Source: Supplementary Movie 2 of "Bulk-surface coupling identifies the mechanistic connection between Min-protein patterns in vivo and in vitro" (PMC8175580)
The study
The authors put purified E. coli MinD and MinE, with ATP, into wide, flat PDMS microchambers whose inner walls carry supported lipid bilayers. No cells are present. They vary chamber height (2 to 57 µm) and the MinE:MinD ratio, and ask how these affect the proteins' distribution on the membrane.

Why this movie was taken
The text cites it for the 25 µm high chamber, in the series with 1 µM MinD and 1 µM MinE. Green is MinD (Cy3 label), red is MinE (Cy5 label), overlaid; the membrane is imaged by spinning-disk fluorescence microscopy. Five square panels sit side by side without labels; they are probably separate fields or repeats, but this is not stated, and different conditions cannot be excluded. The printed clock runs from 0 to 54 min, about 1 min per frame; imaging normally began after 30 min of incubation. Some panels are black by the end. The scale bar has no printed length.

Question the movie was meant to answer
How are MinD and MinE distributed on the membrane, and does this change over time?

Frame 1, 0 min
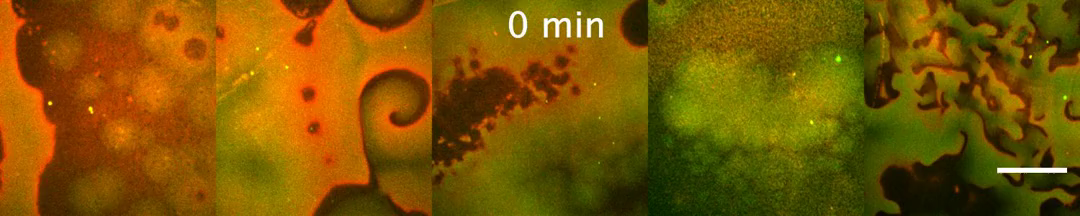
This is a cell-free version of the system that positions the *E. coli* division site: MinD, MinE and ATP exchanging between solution and supported bilayers. From earlier work, MinD-ATP binds membrane cooperatively and recruits MinE, which triggers ATP hydrolysis and releases MinD. MinD must then exchange ADP for ATP in the bulk before it can rebind. Chamber height sets how much solution supplies each patch of membrane and how strongly the facing membranes can influence each other through it. The experiment asks what distribution results and whether it lasts.

The proteins are already far from uniform, as expected if incubation preceded imaging, and the fields differ in state. The second holds a spiral, the usual form of a rotating wave. The third has a cluster of depleted holes in covered membrane, and the fifth has broken, labyrinth-like fronts. The first combines a sharp-edged covered domain with soft-edged patches on sparsely covered membrane, probably MinD beginning to rebind, though out-of-focus signal from the opposite wall could contribute. The fourth is diffuse and cloudy.

MinE is enriched over MinD along many borders with depleted membrane, consistent with MinE-driven detachment at the rear of a wave. A single frame cannot show which way these borders move.

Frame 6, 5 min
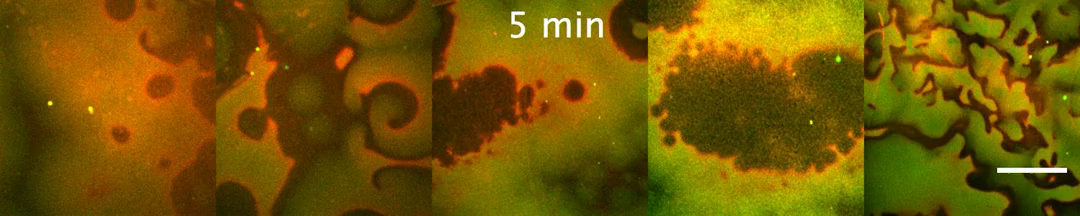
The membrane is cycling: MinD and MinE load it, clear from it and reload within about 3 to 5 min in the first four fields. The differences I noted there were therefore partly differences in phase; the fourth field's cloudiness was one stage of its cycle, and the first field's covered domain with soft patches returns at 3 min.

Detachment is abrupt and local. Holes open in covered membrane, expand and merge within a minute or two, their MinE-rich rims advancing into the covered area. That motion now supports MinE-driven release at these edges. Reloading is gradual and soft-edged, starting inside the holes, where membrane cleared first. This favours real rebinding over haze from the opposite wall. Recovering patches look MinD-rich, and MinE's share rises before holes reopen, as expected if MinE accumulates until hydrolysis outpaces binding.

Holes return at nearly the same sites, so each patch probably keeps its phase, or local membrane features favour release. The spiral regains its 0-min form at 3 min, so it turns about once in that time. The fifth field keeps its broken fronts while they shift; one-minute sampling could hide full rotations.

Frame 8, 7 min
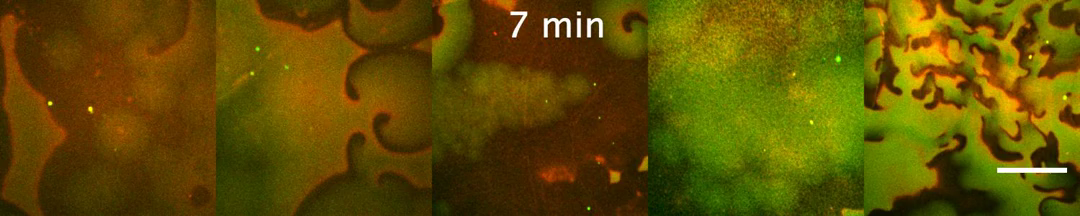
The membrane cycle now shows its timing: each patch reloads in roughly the order it cleared. In the third field, holes merge and sweep nearly all the membrane bare. By 7 min MinD has returned as a soft patch that reproduces the 5-min hole cluster, including a round lobe where the isolated hole lay. The first field does the same, with rounded patches appearing inside former holes while the last covered strip is still shrinking. Released MinD is probably available throughout the nearby solution, so this delay suggests that each membrane patch keeps a local refractory state. Freshly cleared areas look MinE-tinged, so lingering MinE may hold MinD off until it leaves, as proposed from other work.

The fourth field goes from largely bare to broadly MinD-rich within a minute. In the second, MinE's share rises on the reloaded membrane beside persistent, shifting spiral fronts. The fifth field keeps its short, hooked fronts without clearing as a whole, so its patches remain out of phase.

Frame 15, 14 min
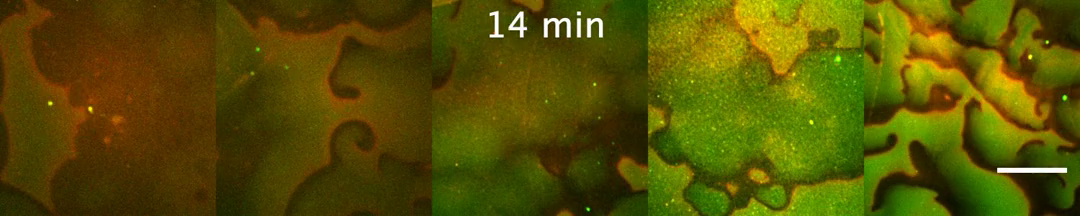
The third field completes another cycle in about 5 min, and its clearing follows its loading. The patch where MinD rebound first spreads, becomes MinE-rich by 9 min and is a hole of the same outline by 10 min. That hole spreads over most of the field, and MinD is returning by 13 to 14 min. Release thus seems set by time since loading, probably through MinE build-up, so each cycle hands its pattern to the next; a fixed membrane cue is still possible.

In the first field, a hole reopens at one site about 3 to 4 min apart, each with MinD rebinding at its centre: a repeating target-like source. The second keeps its facing spiral fronts while holes recur beside them.

The fourth field stays covered for longer before releasing: holes opened by 4 min, and the next set only at 10 min, against about 3 min for its earlier cycle. It then refills so soon after release that only a narrow bare band separates old, MinE-rich membrane from fresh, MinD-rich membrane. The refractory period there must be short. The fifth field's short hooks give way to longer, more continuous fronts, so neighbouring patches are probably coming into step.

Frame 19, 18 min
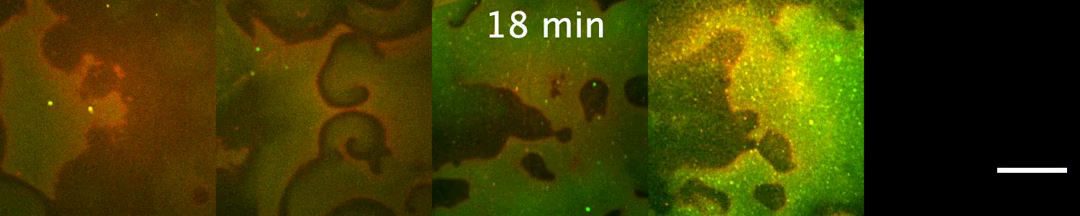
Each field now repeats on its own clock, so the oscillation is self-sustaining. In the first, MinD and MinE clear, reload and clear again, and by 18 min the covered domain has almost the same outline as at 14 min. The second field's facing fronts are probably a counter-rotating spiral pair: they merge, reopen and regain their 14-min form at 17 min, implying a period near 3 min unless sampling hides extra turns.

The fourth field supports release by MinE build-up. The reloaded patch becomes MinE-rich by 16 min, breaks into holes there at 17 min, and these merge by 18 min while MinD-richer membrane stays covered. The third field's slower cycle likewise reopens holes from 15 min.

In the fifth, MinD refills one side of a bare pocket as MinE-rimmed membrane retreats on the other, as in a travelling wave. Its proteins persist through 17 min, so the abrupt blackness probably marks the recording's end, not detachment.

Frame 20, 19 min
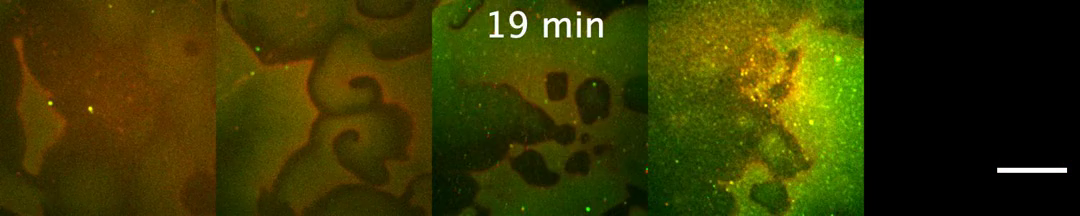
Release and rebinding now overlap within single fields. In the fourth, the MinE-rimmed edge eats further into covered membrane and breaks it into ragged, MinE-rich remnants, while MinD haze refills the older bare area behind and a smaller hole. The last islands to clear have the highest MinE share, as expected if MinE outlasts MinD or rebinds its remaining neighbours while hydrolysis empties the patch. Some bright specks there may be aggregates.

The third field shows the same order at lower density: new holes open in the covered membrane ahead while MinD softly returns in the oldest part of the large hole. Separate new openings suggest that patches reach the release point independently, not only by an advancing edge.

In the first, the covered domain shrinks within a minute to a MinE-edged sliver as reloading begins around it. The second field's paired fronts turn and shift but persist, with MinD reloading behind them.

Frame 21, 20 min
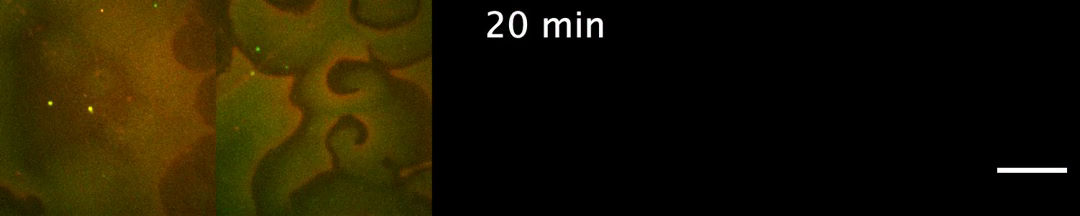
In the first field, release has already passed to the membrane that reloaded first in the new cycle. The last MinE-edged sliver of the old domain has gone, leaving that side sparsely covered, with only a faint MinD haze. The opposite side is now MinE-rich, and two small holes there at 19 min have widened into large, sharp-edged clearings with rounded margins. Detachment therefore starts at small sites and spreads within about a minute, consistent with MinE build-up tipping loaded membrane into release. The two bright specks stay put and no hole opens around them, so they are probably stuck aggregates, not triggers.

In the second field, the spiral pair keeps its facing hooks while its outer front eats into the neighbouring covered domain. The MinE-rich edge retreats ahead of a bare band, and MinD-containing membrane follows behind: an outward-travelling wave.

The third and fourth fields go black at once from well-covered membrane, most simply because their recordings ended, so their later behaviour is unknown.

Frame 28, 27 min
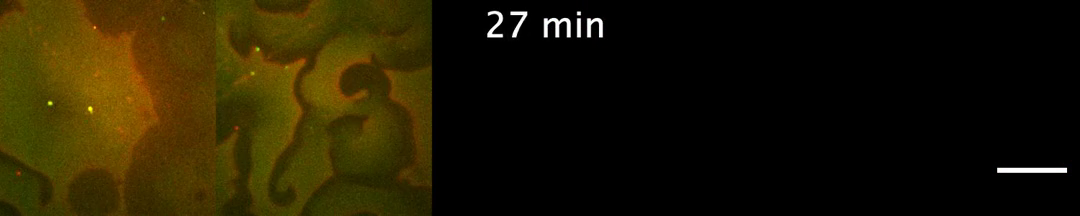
The first field completes a full cycle and begins retracing it, so its spatial order of release is inherited from cycle to cycle. Holes opening in the MinE-rich, earliest-loaded membrane merge by 22 min and clear that side. The MinE-rimmed edge then crosses the field, leaving one remnant by 24 min, while MinD and MinE reload behind. At 25 min the field resembles 20 min, and at 27 min its jagged edge nearly matches that at 22 min. The small hole at the near margin also reopens in place but merges slightly later, implying a period just over 5 min, against about 4 min earlier. A fixed membrane cue could also hold these sites. The order is steady while the tempo slackens, so the chemistry is probably changing slowly; ATP decline is one possibility.

In the second field, the facing hooks curl, join into a figure-eight and separate again about every 4 min, probably rotating about their tips. A trailing front that earlier ran on unbroken now ends freely in the covered membrane and curls at its tip at 23 min and again at 27 min, so the break is renewed with each turn. By 27 min one spiral tip also has a broader bare core.

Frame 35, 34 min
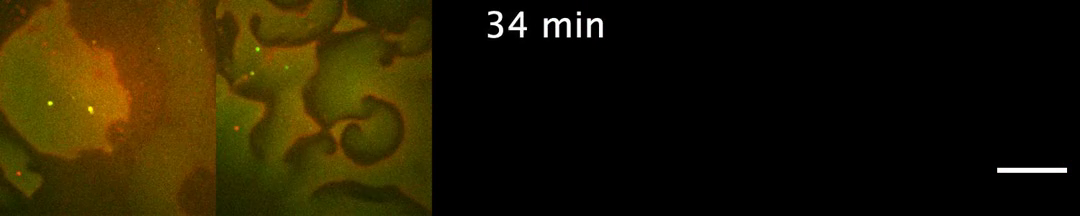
The first field completes another cycle in the same spatial order but takes about 6 min, with last remnants at 24 and 30 min and the 27-min edge largely restored at 33 min. Earlier intervals were about 4 and just over 5 min, so the cycle is slowing; falling ATP/ADP or slower MinE turnover could explain that.

Holes open in MinE-rich membrane ahead of the edge at 28 min, and the domain collapses by 30 min. MinD reloads the last-cleared area latest, again fitting a local refractory state. At 34 min, a MinE-rich spot marks one of the 28-min hole sites, suggesting local MinE build-up before release, perhaps held there by a membrane feature.

In the second field, the main spiral at 34 min nearly repeats its 30-min form, consistent with rotation about every 4 min. The curl I noted at 27 min merges into a broader clearing within two minutes, but a front with a free, blunt end forms again in almost the same place at 31 to 32 min. The curl itself is short-lived, then, while the break in the front persists from turn to turn.

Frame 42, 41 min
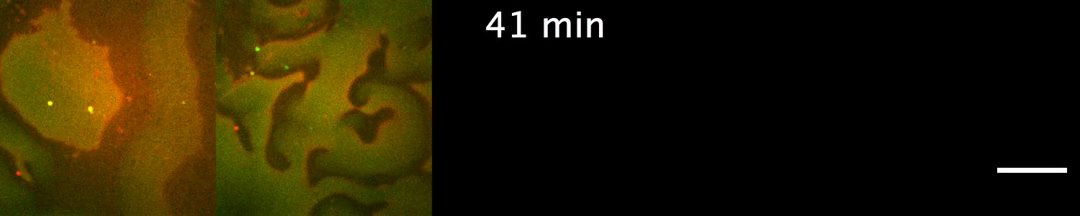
Both surviving fields now take longer to repeat, which strengthens the case for slowing. In the first, MinD and MinE clear, reload and nearly restore the 34-min domain only by 41 min, about 7 min against 6 before. In the second, the inner hook, outer arc and neighbouring slit of 36 min return at 41 min, roughly 5 min after earlier estimates of 3 to 4. Depleting ATP, accumulating ADP or loss of protein activity could each explain slowing in both; one-minute sampling makes the sizes approximate.

The spatial pattern outlasts the change in tempo. In the first field, the MinE-rimmed edge retreats inward and breaks up. Its last remnant at 36 min is an arc around a dim patch holding one bright speck, so local release near that speck is possible, though not shown to start there. By 38 min MinD has reloaded the surroundings, and this last-cleared core fills only by 40 min, again suggesting a local refractory state.

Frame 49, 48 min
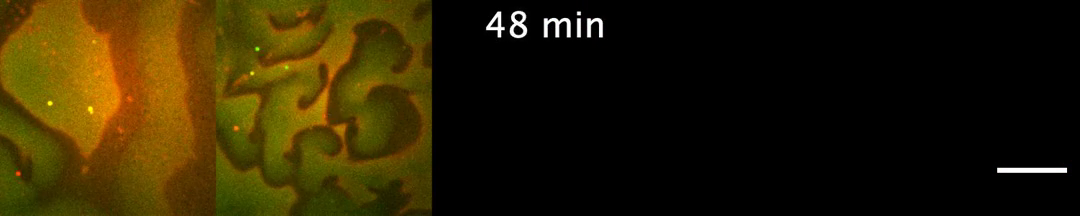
The oscillation is still slowing, though by less per cycle. In the first field, the MinE-edged domain breaks up at 42 min, is a ragged strip at 43 min, 7 min after the remnant at 36 min, and is gone by 44 min. The previous two remnants were 6 min apart. Its outline is largely restored at 48 min. In the second, the hook, arc and slit of 41 min return at 46 min, and 47 min closely matches 42 min, a period of about 5 min against 4 to 4.5 around 34 min. Such a steady drift fits gradual loss of ATP or of active protein better than one early change, though the movie measures neither.

In the first field, a MinE-rich edge sweeps inward from 44 to 48 min, with reloading behind it. It covers about 15 µm per minute, taking the bar as 100 µm, roughly half its pace at 25 to 28 min, so slower release fronts accompany the longer cycle. Ahead, MinD fills the last-cleared core only by about 47 to 48 min, so the refractory delay lasts roughly 3 to 4 min. No hole opens around the stuck specks at 42 min; detachment reaches them from the domain's edges. That weakens my suggestion of local release near one speck.

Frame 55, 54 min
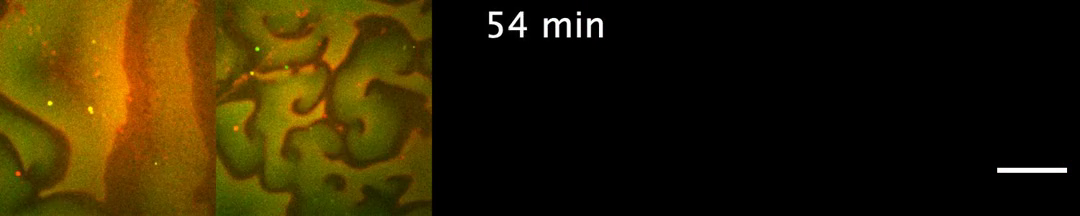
MinD and MinE are still cycling in both surviving fields when the recording ends. In the first, the old domain is eaten inward from its edges. Its MinE-rich rim turns ragged by 50 min, an arc remains at 51 min, and that is gone by 52 min. Comparable remnants at 36 and 43 min put the period at 7 to 8 min. The edge already lies beside the stuck specks at 50 min, so that arc needs no release starting at a speck.

Behind it, a second MinE-edged front sweeps inward and by 54 min brings back the covered and bare bands much as they stood at 47 min. Successive waves therefore follow one route, with reloading moving softly into the core, still dim about 3 min after clearing, as a refractory state predicts.

In the second field, MinD refills the broad bare lobes by 50 to 51 min, leaving small curls. These lengthen into the 48-min form by 53 min, and 54 min resembles 49 min, a period of just over 5 min. ATP therefore still supports the cycle, and each field keeps its own pattern, perhaps set by its history.

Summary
This cell-free system repeatedly loads and strips MinD and MinE from supported membrane. From earlier work, MinD-ATP binds cooperatively and recruits MinE, which triggers hydrolysis and release; MinD must then regain ATP before rebinding. At 0 min the five fields already differ: a domain with soft patches, a spiral, clustered holes, diffuse cover and broken fronts. By 5 min the first four have cycled. Loaded membrane becomes MinE-rich, holes open and merge within a minute or two, and MinD returns softly, usually first where membrane cleared first. In the fourth field, refilling by 14 min follows close behind release. The fifth joins its fragments into longer fronts by 14 min. The fifth field goes black by 18 min and the third and fourth by 20 min, probably because their recordings ended. The first two still cycle at 54 min, but their periods have lengthened smoothly, from about 3.5 to just over 7 min and from about 3.3 to just over 5 min. The fourth field's cycle had also lengthened, from about 3 to 6 or 7 min, before it ended.

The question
MinD and MinE largely share the same covered areas, but their proportions differ: MinD's share is highest on recently loaded membrane, while MinE is enriched in older membrane and at borders being stripped. The distribution changes continually, as spirals, travelling fronts and near-synchronous loading and clearing, and no field settles into a static pattern. Frames at 0, 14 and 20 min show the variety; 34 and 54 min show persistence in two fields. The movie clearly answers both parts qualitatively for these fields. Displayed brightness falls strongly by about 20 min and partly recovers in both surviving fields, for reasons the movie does not show, so absolute densities cannot be compared over time. It only partly explains what selects each pattern: panels are unlabelled, three end early and sampling is coarse. The second field also appears, rotated, as one of five unlabelled panels in the paper's first movie, where the same-length bar reads 100 µm. This supports repeats at 25 µm but does not prove it for all fields.

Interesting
First, the period lengthens in both surviving fields, and I am now confident of it. Release fronts slow too: the first field's edge moves at about 28 µm per minute at 25 to 28 min and 15 at 44 to 48 min. In the first movie, three of the five panels, including the second field, slow steadily, but one with regular wave trains holds a period near 3 min from about 10 min on, so slowing is not universal. If that panel is the tallest chamber, a larger reserve of ATP or active protein per membrane area could explain it. ATP loss is less likely if these chambers held an ATP-regeneration system, as in related chamber experiments (PMC5217063). Measure ATP, or add ATP or fresh protein, across heights.

Second, the second field carries more separate, curled fronts at 54 min than at 14 min, although its cycle is slower. A trailing front breaks by about 22 min, and its free end returns on successive turns. Fronts may break where membrane has not recovered, and their slower advance fits closer packing. The increase is fairly clear, its cause uncertain. Track spiral tips, front speed and spacing in repeats, testing whether imaging light contributes.

Third, the first field's last-cleared core stays dim for about 3–4 min while its surroundings reload, and successive cycles follow similar routes. Lingering MinE may hold a local refractory state, a proposed idea that others treat as fine-tuning, since patterns form without MinE's membrane-targeting sequence (PMC5473585). Membrane defects could also guide the order. Follow single MinE molecules after clearing, compare MinE mutants with weakened membrane binding, and wash out and restart the proteins on the same bilayer: a fixed cue should restore the route.

